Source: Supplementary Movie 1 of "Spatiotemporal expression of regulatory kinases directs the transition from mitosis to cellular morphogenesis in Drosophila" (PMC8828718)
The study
The authors study how muscle precursors (myotubes) take on their shape in living Drosophila embryos, and test the role of the serine/threonine kinase Bsd. The bsd1 allele is a nonsense mutation (Q545*) predicted to truncate the protein.

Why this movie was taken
It compares one identified body wall muscle precursor, the longitudinal oblique 1 (LO1) myotube, in wild-type and bsd1 embryos, from Stage 12. slou.Gal4 drives eGFP (green) and nRFP (violet/magenta, a nuclear label by its name); it is active in the founder cells of five muscles, including LO1, so other labelled cells can be in view. Top row: wt; bottom row: bsd1. Left: both colours merged; right: one channel in grey, apparently nRFP (not stated). The caption says arrowheads denote the dorsal leading edge of the myotube; none are visible in the first and last frames. The clock runs from 00:00 to 04:35, most likely hours:minutes (the methods give 6 min between scans). Scale bar length not stated.

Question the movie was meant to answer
How do the shape and position of the LO1 myotube change over time in each genotype, and do the two genotypes differ?

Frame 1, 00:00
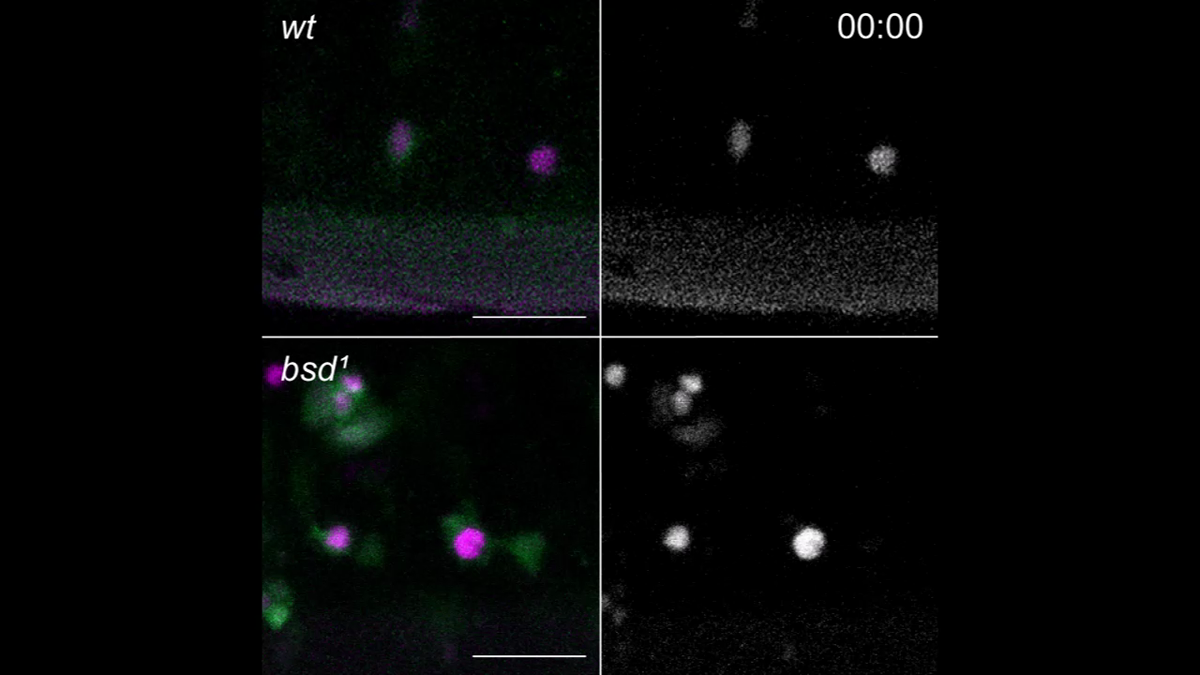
Each larval body wall muscle in Drosophila starts from one founder cell, whose identity transcription factors, such as Slouch, give it a particular position, size and orientation. The founder extends leading edges across the segment toward tendon cells in the epidermis and becomes multinucleate by fusing with fusion-competent myoblasts. In LO1, other work found that the edges navigate and reach their attachment sites before the cell becomes multinucleate (PMC11417883). This requires directional cues, a remodelled cytoskeleton and, later, positioned nuclei. The experiment asks whether the kinase Bsd is needed for LO1 to take its shape and position. eGFP should report cell outline, and nRFP should report nuclear position and, as fusion adds nuclei, nuclear number.

Both embryos are at an early, unelongated state. In wild type, two well-separated cells each carry a single compact nRFP nucleus, with cytoplasmic eGFP barely above background, probably because Gal4 output is only beginning to accumulate. They may be equivalent founders in neighbouring segments, though nothing yet marks which is LO1. In bsd1, two comparable cells have single round nuclei and short, irregular eGFP-filled cytoplasm nearby, and a separate cluster probably includes other slou-expressing cells. The mutant's brighter signal could reflect reporter level, depth or slight differences in age, so it isn't evidence of a phenotype. No cell in either genotype has become an elongated myotube.

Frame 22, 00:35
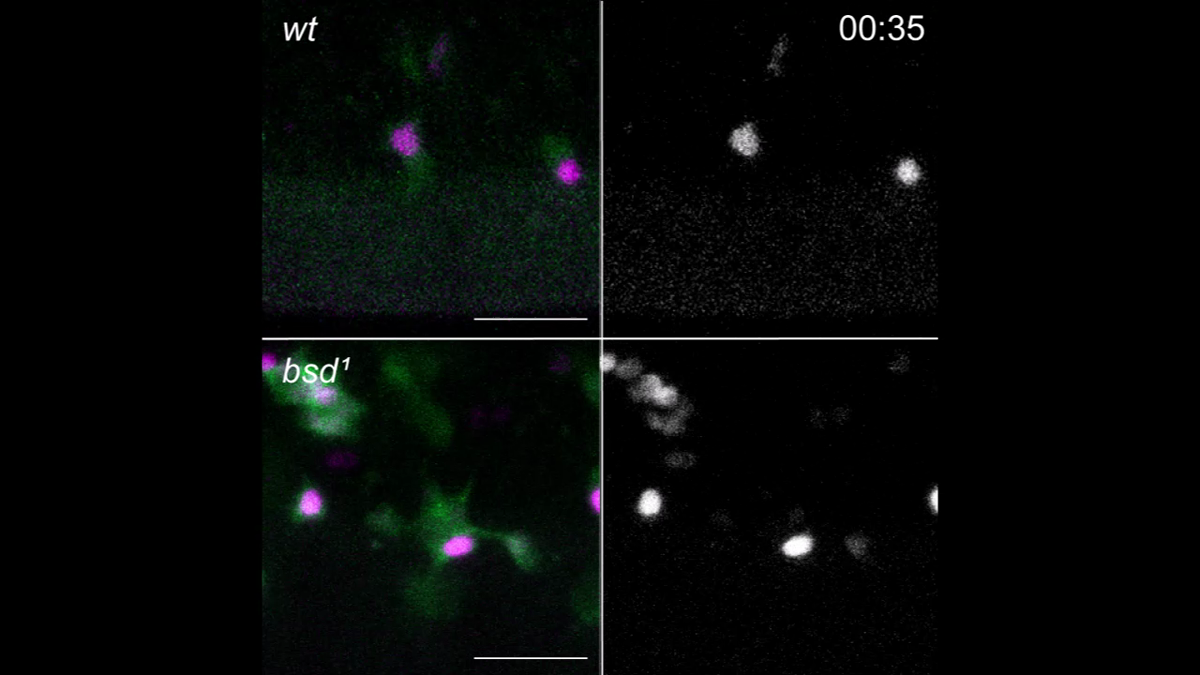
The slou-expressing cells are building up reporter and beginning to change shape, though none is yet an elongated myotube. In wild type, each of the two cells still has one compact nucleus. Their nRFP has strengthened, and faint eGFP now shows a short cytoplasmic lobe on one side of each nucleus, consistent with Gal4 output accumulating.

The brighter bsd1 cell spreads a broad cytoplasmic body to one side of its nucleus. Its projections are remodelled repeatedly, from one tapered tip to two pointed ones, probably by actin-driven exploration that has not settled on a direction. A thin process joins it to a neighbour that gains weak nRFP. That could be a newly fused myoblast importing nRFP, or a separate slou-positive cell in contact.

The mutant cell can therefore still protrude, but wild-type eGFP is too dim for a fair comparison. Nuclei move slightly apart in both embryos, probably through Stage 12 tissue movements rather than migration.

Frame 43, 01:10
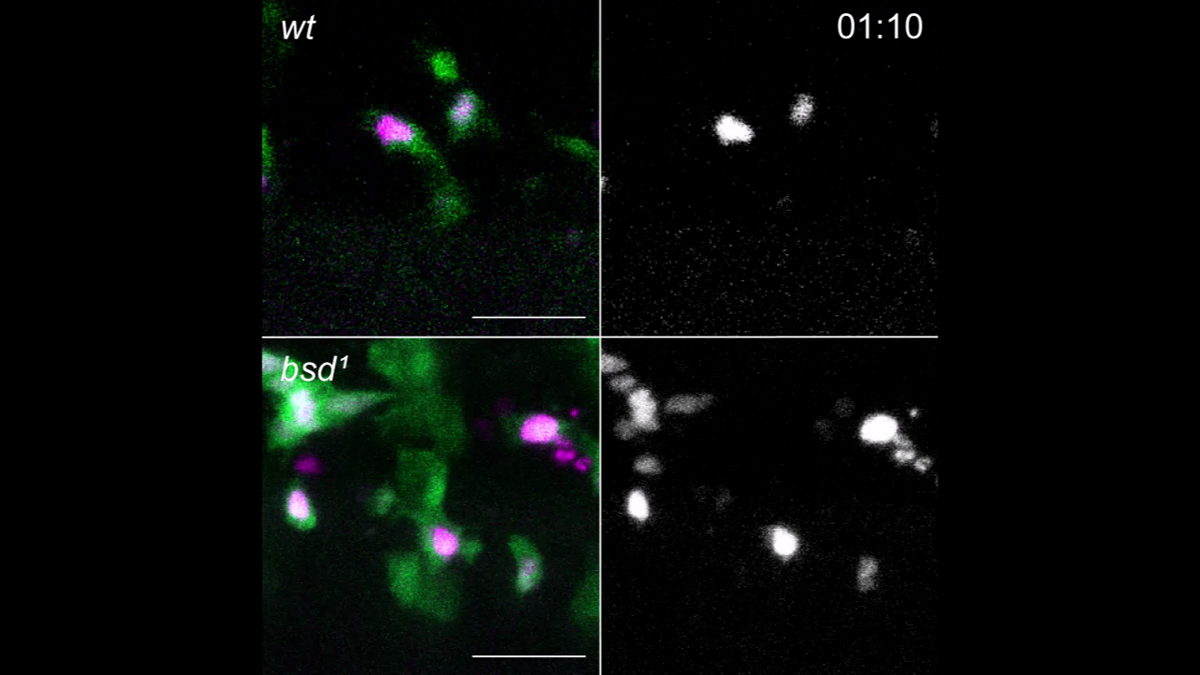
The wild-type cell is polarizing into an early myotube. Its nucleus stretches along the cell's axis by about 00:45, and the short lobe lengthens into a curved process, with a little cytoplasm at the opposite end. The process now meets a swelling with very faint nRFP, which could be its own tip or a contacting cell. Near the cell, another pair of small nRFP nuclei can be told apart from about 00:50, beside a separate eGFP-rich body. The two nuclei brighten, come closer and overlap by 01:10 but stay clear of the myotube, so fusion isn't evident.

In bsd1, the two points resolve into one broad process by about 00:50, but its nucleus becomes rounder. Dim, nRFP-poor eGFP-positive cells overlap its far end, making true length uncertain. The thin bridge weakens and is lost, leaving a stub while the neighbour keeps its own nucleus; this favours transient contact over the fusion suggested earlier. Small nRFP particles travel past together, probably apoptotic debris carried by a macrophage.

Both cells can therefore extend, and a specific bsd1 defect isn't yet clear.

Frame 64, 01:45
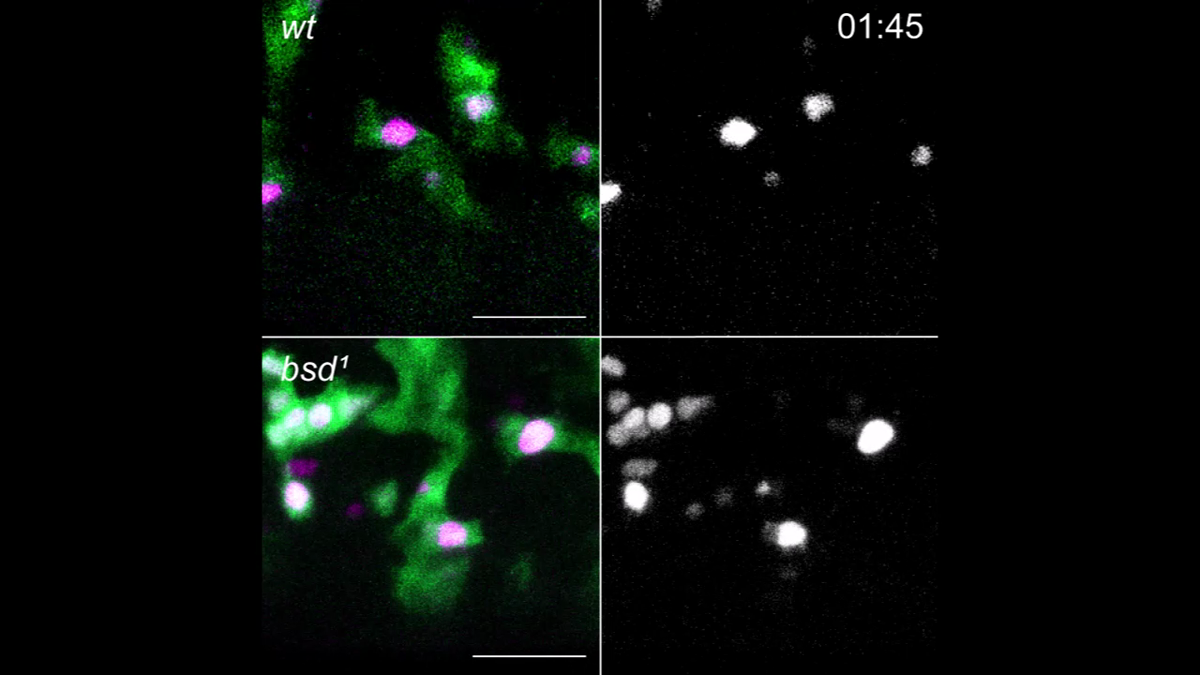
The wild-type myotube is consolidating its polarity and probably recruiting a fusion partner. Its thin process has broadened into an oblique cytoplasmic body continuous with the former swelling. A faint nRFP spot inside it is now clearer and closer to the founder nucleus. This favours a newly added nucleus importing nRFP over a bare leading edge, though an overlapping cell isn't excluded. The neighbouring pair of nuclei separates again from about 01:20 and overlaps by 01:45. Because both were already distinct before 01:10, this is two nuclei passing over each other rather than a division.

The bsd1 cell draws its broad process into a narrow, brighter strand by about 01:25. The strand reaches a large eGFP-positive mass, so where the cell ends is still unclear. A second broad mass overlaps the opposite side, and its boundary with the cell can't be seen. Weak nRFP lies beside the main nucleus from about 01:20 and within the strand by 01:40, hinting at fusion here too; a smaller, sharper spot at the strand's edge at 01:45 has little eGFP and could be debris. The mutant's elongation is therefore not simply blocked, but its outline is less compact than wild type.

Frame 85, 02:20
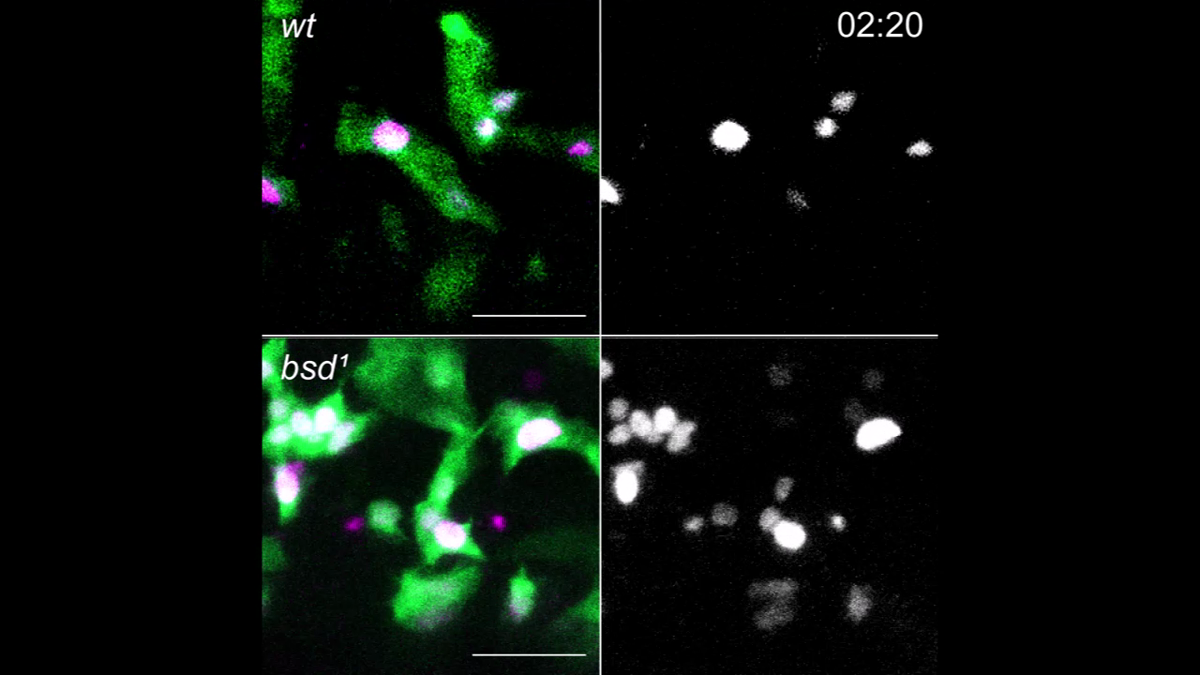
Both myotubes have now elongated and probably gained nuclei. In wild type, the founder cell has become a smooth oblique tube with a tapered end, probably ventral-posterior, and a short, broad end, probably dorsal-anterior. The founder nucleus keeps close behind the broad end, about a quarter of the way along, while the weak nRFP nucleus sits toward the tapered end, so the gap between them widens. In other LO1 recordings the founder nucleus also follows the dorsal leading edge (PMC11417883). This fits fusion followed by nuclear spreading, though an overlapping cell remains possible. The neighbouring pair of nuclei separates along a line that leans away from the eGFP-rich body beside it, so the pair may belong to another cell.

In bsd1, the small sharp nRFP spot leaves the strand, crosses back and ends on the other side without eGFP, so it was probably debris. A gap opens below the main nucleus around 01:55–02:00, and the mass beyond has its own weak nRFP, so it is probably separate cells. Weak nuclei beside the main nucleus and within the strand remain the better fusion candidates. By 02:15–02:20 a thin process from the strand's far end touches a neighbouring labelled cell. The mutant therefore elongates, but keeps several pointed projections around its main nucleus, perhaps reflecting less focused polarity.

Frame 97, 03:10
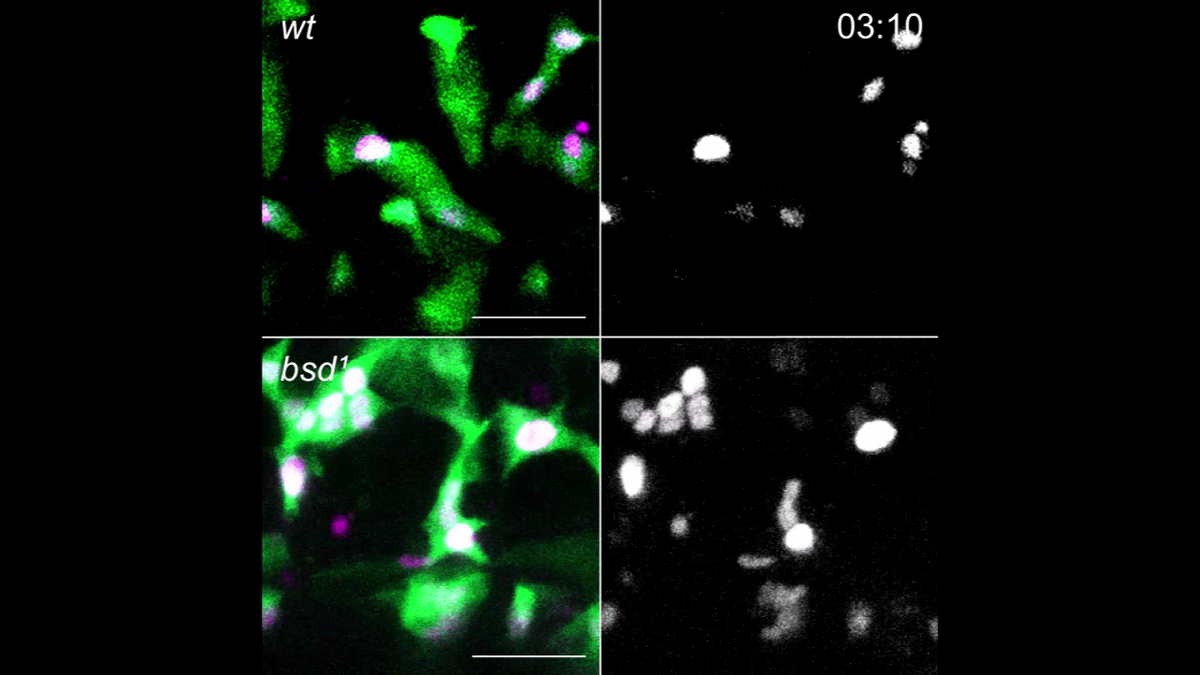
The wild-type myotube keeps extending without changing its plan. Its founder nucleus flattens at the broad end, while the weak nucleus stays well forward, consistent with dispersed nuclei in a shared cytoplasm. A small eGFP-positive cell brightens, moves to the myotube's flank and stretches a thin process by 03:10. It remains distinct, so it could be another slou-expressing cell or a macrophage rather than a fusion partner. The neighbouring pair of nuclei moves off in a narrow process of its own, leaving the eGFP-rich body tapered and without visible nRFP.

In bsd1, the strand thins and its weak nuclei line up against the main nucleus instead of spreading. A small rounded cell touches the main cell by 03:00 and is gone at 03:10, when a flattened nRFP-positive body lies nearby; fusion, deformation or loss from focus could explain this. Pointed projections persist. Tight nuclear grouping may therefore be emerging as a difference. The clock jumps from 02:25 to 03:00, but neither embryo changes more across that step than across ordinary ones, so it is probably a labelling step rather than half an hour of missed development.

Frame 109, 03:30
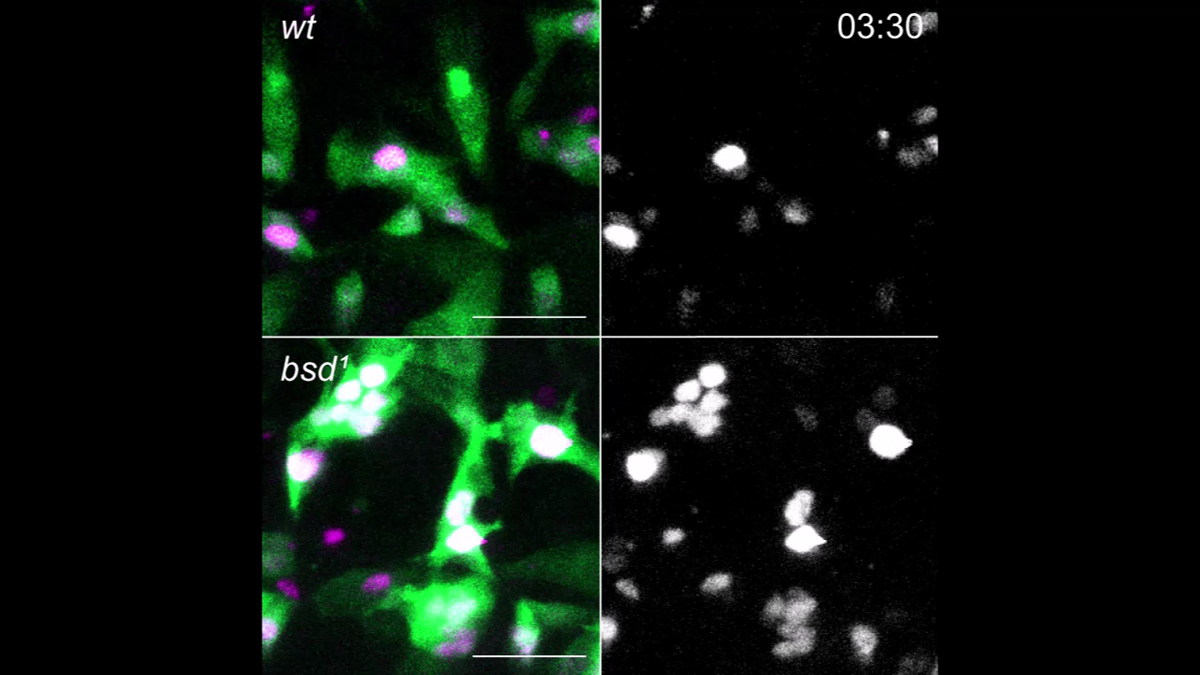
Wild-type LO1 now mostly refines its form: its tapered end barely advances, while the broad end, probably its dorsal-anterior leading edge, fills into a wider lobe. The founder nucleus shifts inward and rounds, so its gap from the weak forward nucleus narrows by about a third until 03:25, then partly reopens. A third, very faint nRFP spot appears between the two from about 03:25, and a dim shoulder shows beneath the founder nucleus by 03:30; both could be newly added nuclei. Nuclei are therefore still being repositioned, probably along microtubules, but remain apart. The small flank cell presses against the myotube at 03:15–03:20, then pulls away with its own weak nRFP, showing contact without visible fusion.

In bsd1, the column of weak nuclei shortens into a compact body against the main nucleus, strengthening the case for tight clustering. Side projections persist around a rounded eGFP-poor notch, and the strand's far end contacts the neighbouring cell again, now through a short, thicker bridge. That could be adhesion or overlap; neither cell shows transferred nuclei. The flattened nRFP body rounds up and moves away, weakening the earlier fusion possibility. Matching sharp points on two bright nuclei are probably an imaging artefact rather than deformation.

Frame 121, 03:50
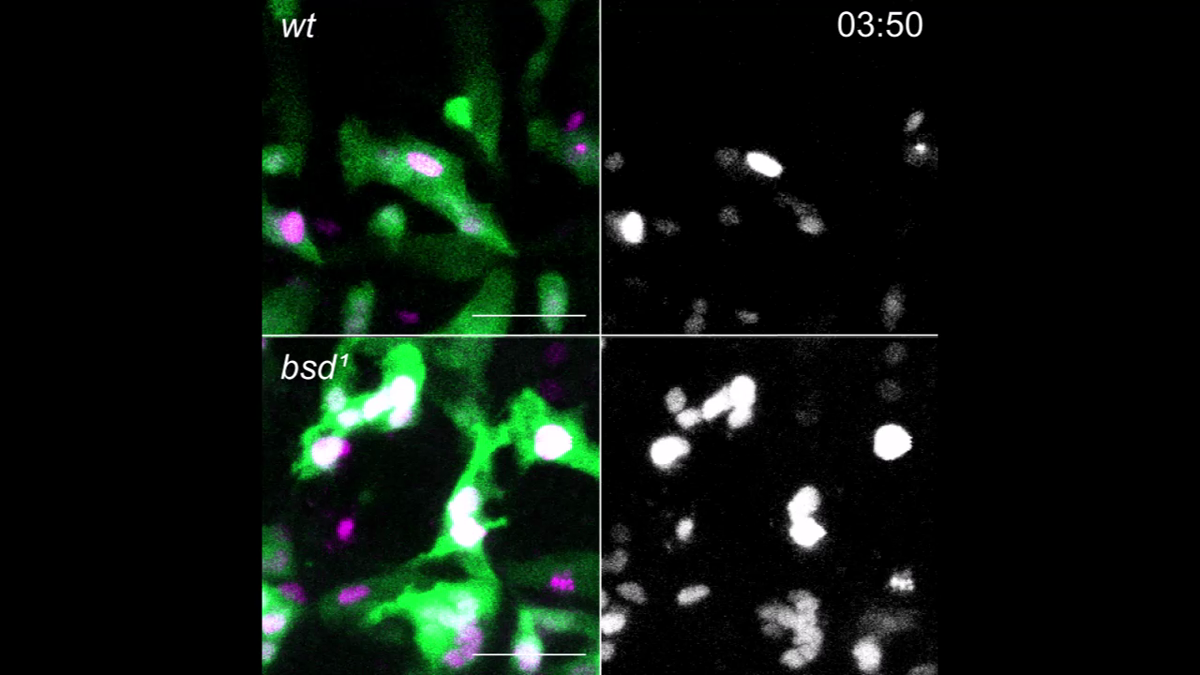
Wild-type LO1 is redistributing nuclei inside a tube whose shape has nearly settled. Its founder nucleus flattens along the cell axis and slides from about a quarter to more than a third of the way from the broad end. A weak nucleus, first a shoulder beneath it, is left behind and stands clear from 03:45. The faint spot between founder and forward nuclei brightens and by 03:50 stretches back from the forward one, so it is probably a further nucleus. These fit fusion-derived nuclei moving through shared cytoplasm, with the rear one hidden at first beneath the founder nucleus. The tapered end advances only slightly, while the broad end, probably the dorsal-anterior leading edge, flares into a wider front. The flank cell rounds up and moves off, further weakening it as a fusion partner.

In bsd1, the two nuclear bodies instead press closer into one stack, and the side projection persists without the strand lengthening. Its link to the neighbouring cell remains. The separate multinucleate cluster does rearrange its nuclei into a row as its cytoplasm arches, so nuclear movement isn't lost generally in this mutant.

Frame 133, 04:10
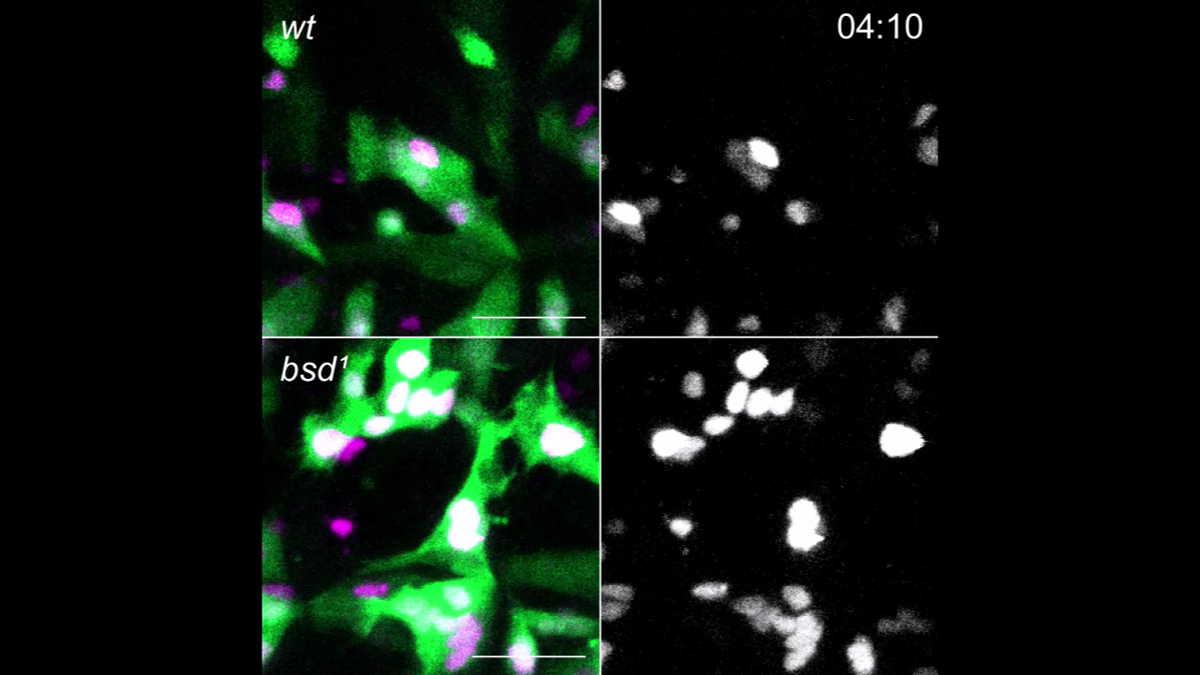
Wild-type LO1 is still rearranging its nuclei inside an almost stationary tube, but they no longer simply spread. The faint intermediate nucleus, close to the forward one at 03:55, trails off the founder nucleus at 04:05 and lies tucked beside it at 04:00 and 04:10, overlapping the rear weak one, while the forward nucleus stays apart. Its net travel is therefore back toward the founder nucleus. The 04:10 wild-type image is a repeat of 04:00, though the mutant moves on, so the apparent step back at 04:05 is probably an ordering fault rather than a reversal. Microtubule motors probably move the nuclei. The tapered end scarcely advances, and the tube narrows behind its flared dorsal-anterior front.

In bsd1, the nuclear stack resolves into at least three nuclei around 04:00, then compacts again, so clustering persists despite local movement. The side projection dwindles, but a thin process beside the lower mass lengthens, and the strand stays joined to its neighbour. Nuclei in the separate cluster fan out as its cytoplasm spreads, again arguing against general nuclear immobility.

